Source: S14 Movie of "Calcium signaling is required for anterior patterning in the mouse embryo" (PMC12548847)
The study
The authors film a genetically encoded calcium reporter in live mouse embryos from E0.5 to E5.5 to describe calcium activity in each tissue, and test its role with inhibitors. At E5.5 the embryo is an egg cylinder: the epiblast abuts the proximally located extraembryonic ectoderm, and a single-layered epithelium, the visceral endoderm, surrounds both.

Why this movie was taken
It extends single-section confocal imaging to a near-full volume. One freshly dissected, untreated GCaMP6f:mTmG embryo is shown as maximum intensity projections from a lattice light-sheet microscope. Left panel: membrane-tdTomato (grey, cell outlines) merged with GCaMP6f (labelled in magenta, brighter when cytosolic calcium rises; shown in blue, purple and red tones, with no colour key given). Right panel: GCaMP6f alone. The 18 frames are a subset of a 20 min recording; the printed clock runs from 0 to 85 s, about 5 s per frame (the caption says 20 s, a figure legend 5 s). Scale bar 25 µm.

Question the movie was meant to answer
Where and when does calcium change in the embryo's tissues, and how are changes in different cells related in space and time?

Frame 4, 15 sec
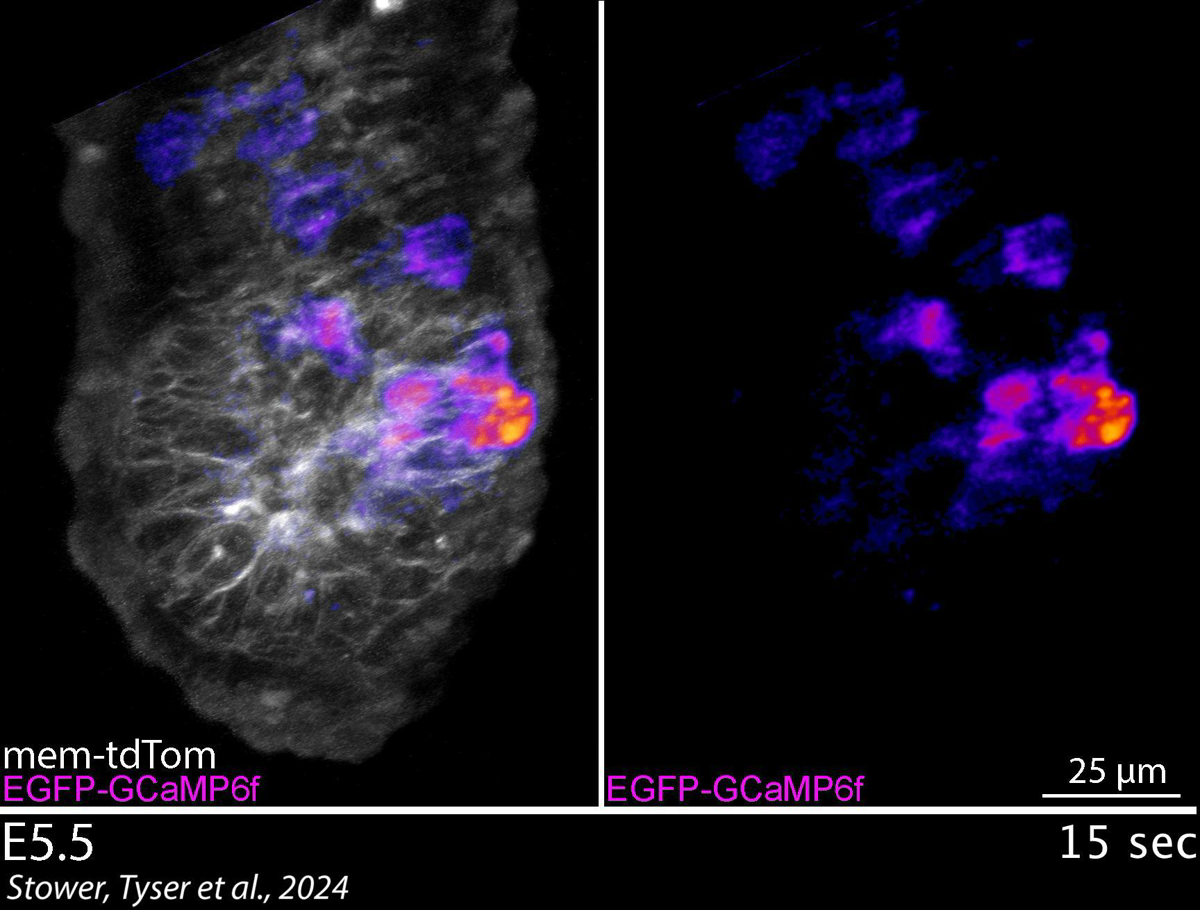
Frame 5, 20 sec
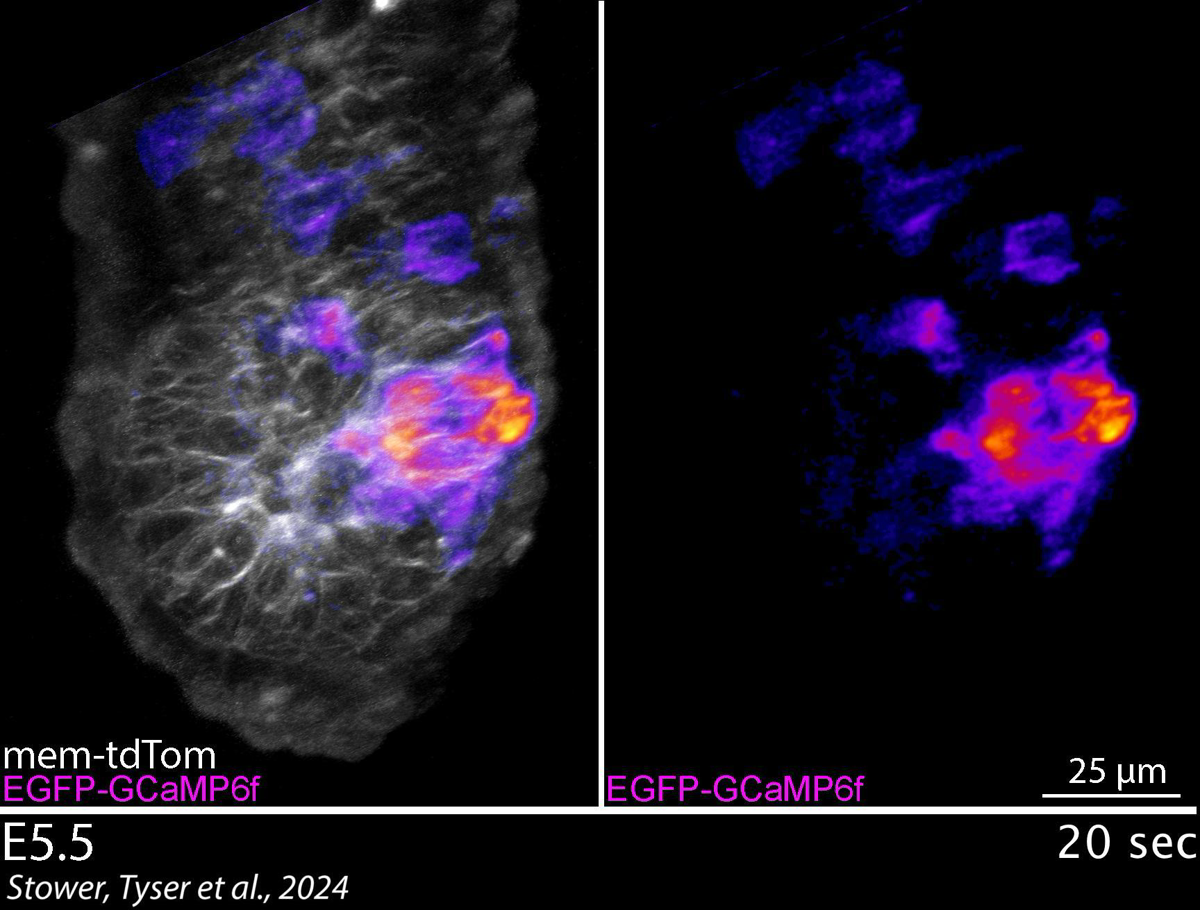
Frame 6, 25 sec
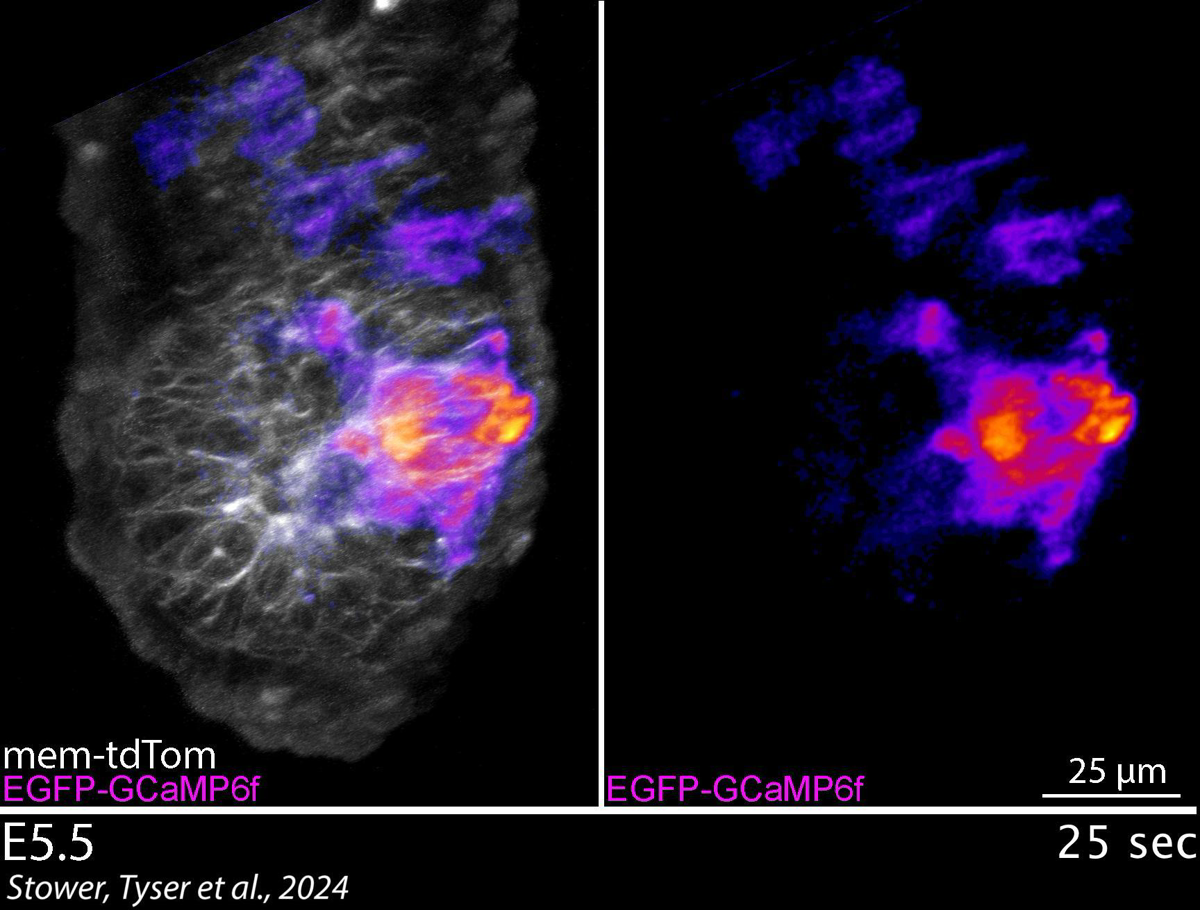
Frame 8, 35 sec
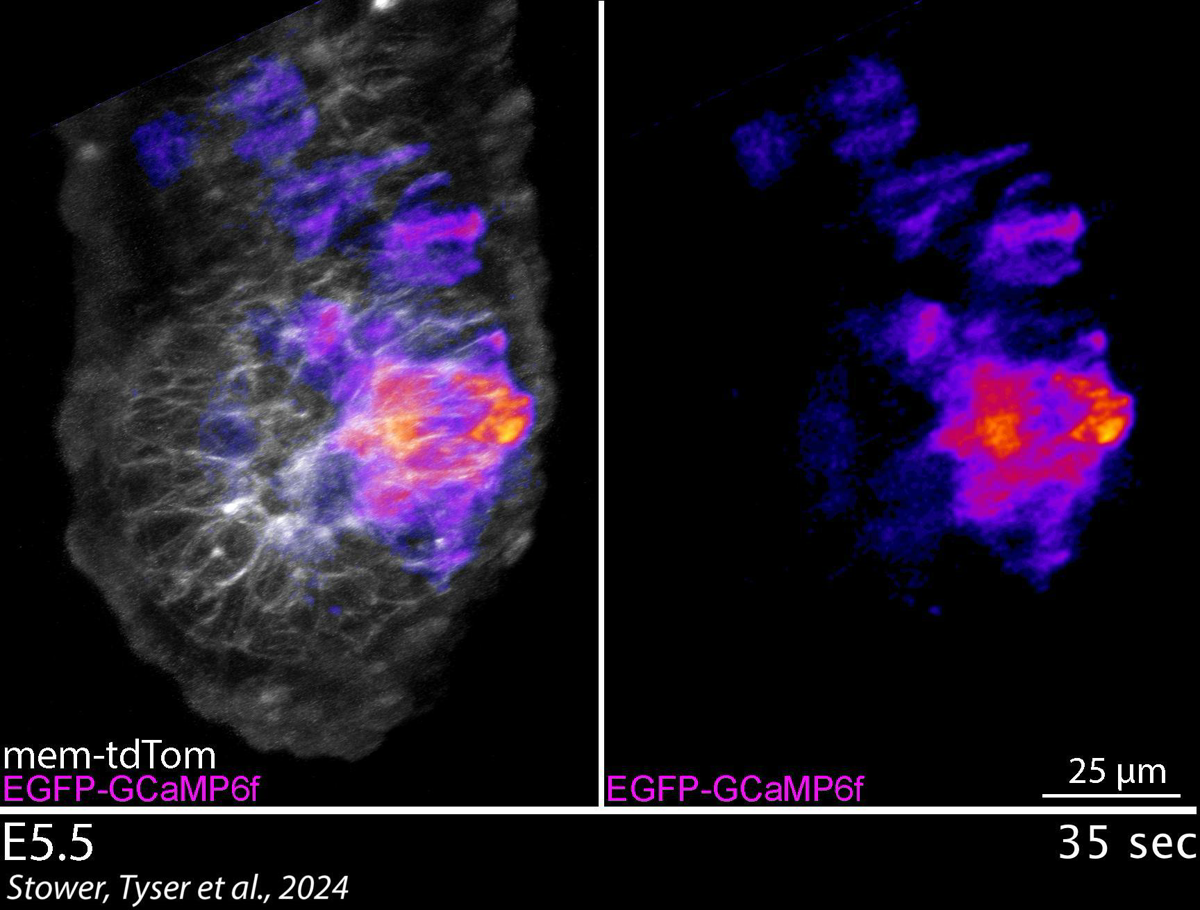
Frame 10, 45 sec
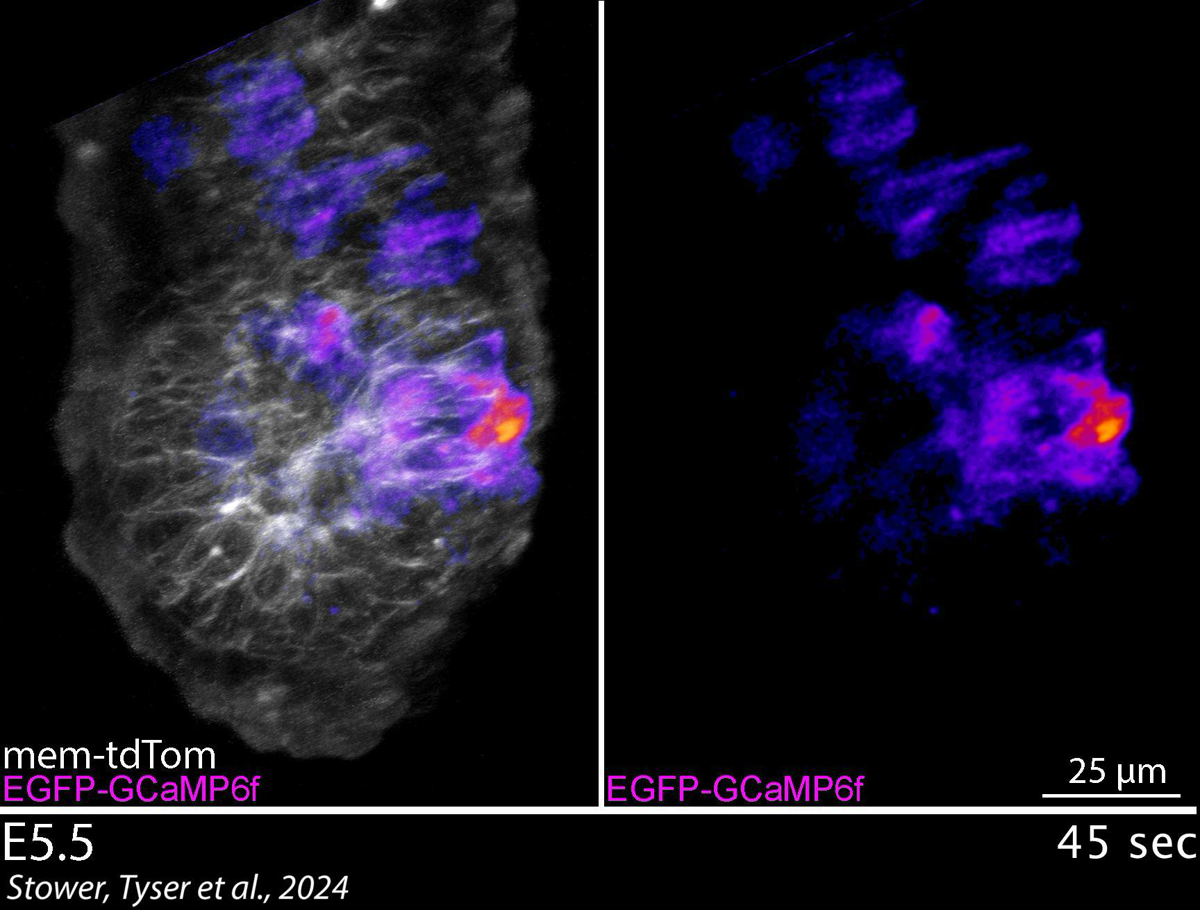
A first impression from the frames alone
First in, last out: signal duration falls with distance from a source that stays on for about 50 s and then shuts off steeply. Seen: the source lights at 5 s and is still intense at 55 s. The recruited epiblast peaks at about 25–35 s and is mostly faint by 55 s. The source then collapses between 55 and 65 s, and its remnant retreats to a crescent just inside the outer edge. Established: a purely self-regenerating wave normally gives transients of similar length in each cell, and recovery follows the order of recruitment. Inference: a sustained emitter may feed a limited, decaying messenger (IP3, ATP or calcium itself) to neighbours that respond only briefly. The steep end looks like a switch, such as closure of an entry route, membrane resealing or sudden loss of stimulus. A small wound or a stressed cell after dissection would fit, but so would a physiological pacemaker.

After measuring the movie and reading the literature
Long calcium flash precedes a brief embryo wave
In this one filmed wave, a small outer spot lights up with calcium first and stays lit about twice as long as the inner cells that follow, which the authors already report; the inner cells start in turn but fade almost together, and whether the spot causes any of this is untested.

What cannot be tested here comes first: cause and mechanism. There is no blocker, death dye, ablation or tissue marker for this wave, and only projections are available, so I measured tiles, not cells.

At E5.5 the inner epiblast is mostly silent for calcium and is occasionally crossed by a wave. In this one wave, a bright spot in the outer layer comes first. The first reader said it is first in and last out, that duration falls with distance, and that it shuts off like a switch.

The first two statements hold in this wave. With no saturation, the source is above half-maximum for about 52 s, against about 24 s in mid-distance epiblast and 20 s at the edge. Beyond 60 px the trend remains in 27 tiles (rho -0.58). It arises because starts are staggered over 12.5 s while ends cluster at 37-46 s: the offset-on-onset slope is -0.38, where equal pulses would give about 1. Simulated projection overlap flattens that slope but does not make it this negative.

The switch is not needed. Once the source begins to fall, it falls at almost the same rate as the one comparable outer cell, in S10. The long plateau is the unusual part. Full return to baseline and an intact-looking outline argue against a dying cell without excluding injury.

A sustained emitter is not a general rule. Of two waves with a resolved outer starter, one contradicts it: in S10 embryo 3 the starter lasts 14 s and fades before the epiblast. That is one optical section, so part of the cell may be missed.

The staggered start with near-common end appears in 4 of 4 waves (S14, S13, S15, S10). Against it, brightness also tracks duration in all four; once brightness is controlled, S13 turns positive (+0.37); and S10's spread of starts is shorter than one frame interval. I therefore hold it at about one in three.

The paper states the central result: in 5 of 19 waves a neighbouring visceral endoderm cell fired first, for longer, and returned to rest only after the epiblast wave ended, citing this movie. Fig 4B shows only 5-25 s; the Discussion names the cell as a possible trigger. S2 Fig shows what appears to be the S10 wave cell by cell, without timing analysis. Signals that last longer near a source are known in cultured astrocytes, and initiator cells are modelled in fly discs.

The headline is therefore already reported. What remains is a tentative timing pattern in the epiblast, and one short-lived starter that limits the emitter idea.

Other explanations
1. Several cells firing in turn at different depths. Against: the lower hot spot alone is on 4.3-55.2 s with one plateau. For: the upper part starts later (9.8 s), and basal epiblast ends may lie over it. Sole cause 0.08; some contribution likely; only the raw volume can settle it.
2. Projection overlap making the epiblast gradient. Tested by simulation: three overlapping equal pulses per tile give slopes 0.01-0.84 (S14), 0.29-0.63 (S13), 0.17-0.40 (S15), against observed -0.38, 0.01, -0.12. This simple overlap is too weak, but it does flatten the slope a lot, and more or structured overlap is not excluded. 0.2 as main cause.
3. Display black floor or brightness: dim areas look shorter. Controlling for amplitude leaves the onset-offset relation negative in S14 (-0.52), S15 (-0.11) and S10 (-0.85), but it becomes positive in S13 (+0.37), which goes against a general common end. 0.25 as a main contributor.
4. Wound, membrane tear or dying cell. For: bright, long, freshly dissected. Against: full return to baseline by 70-75 s and an intact-looking outline. No death dye. 0.1.
5. Switch-like shut-off: not needed, decay matches the one comparable outer cell (n = 1). 0.1.
6. Saturation or bleaching: saturation excluded in S14; bleaching cannot give an abrupt local fall. 0.02.

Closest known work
PMC12548847 (source; opened): nearest. Same movie; reports the VE transient as longer and last to return to rest. Left as new: the distance gradient within epiblast, the near-common ending, and one short-lived starter in its own S10 movie.
PMC5640625 (opened passages): mechanically started waves in cultured astrocytes; distal calcium returns to baseline by 120 s while calcium near the stimulated cell stays up longer, proximal spread by gap junctions and distal by ATP. Same: duration falls with distance from the source. Differs: imposed stimulus, culture, different tissue.
PMC8601605 (opened passages): fly wing disc model of high-PLC 'initiator' and 'standby' cells joined by gap junctions. Same: distinct initiator cells. Differs: I saw no duration-distance result in the passages read.
PMC4980486, PMC5317010, PMC6312409 (not opened; abstracts only): intercellular calcium waves in fly discs and mouse cochlea.

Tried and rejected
Saturation as the cause of the plateau: rejected. Gradient as only a source-versus-follower contrast: rejected, it persists beyond 60 px. Steep end as a special switch: not needed (n = 1 comparison). Simple projection overlap: too weak in simulation, not fully excluded. S10 first source mask caught the panel edge and was redone.
Against my reading: the amplitude-duration correlation is positive in all 4 waves (S14 0.49, S13 0.70, S15 0.34, S10 0.46); the S13 onset-offset relation turns positive with amplitude controlled. In S10, offset looked flat with distance when the source was included (-0.06) but falls in epiblast alone (-0.45; onset +0.50, duration -0.50), so the outer cells ended first.
Widths of 31 mixed-tissue peaks in S9 and S10 were no longer than 17 s, so 52 s is unusual, though on a different microscope and in single sections. S13's clock appears four times too fast against Fig 4A. S14's 5 s matches the Fig 4B legend, but a 20 s interval, as its caption says, would scale all S14 times by four and leave ratios unchanged; it would make the source even more unusual.

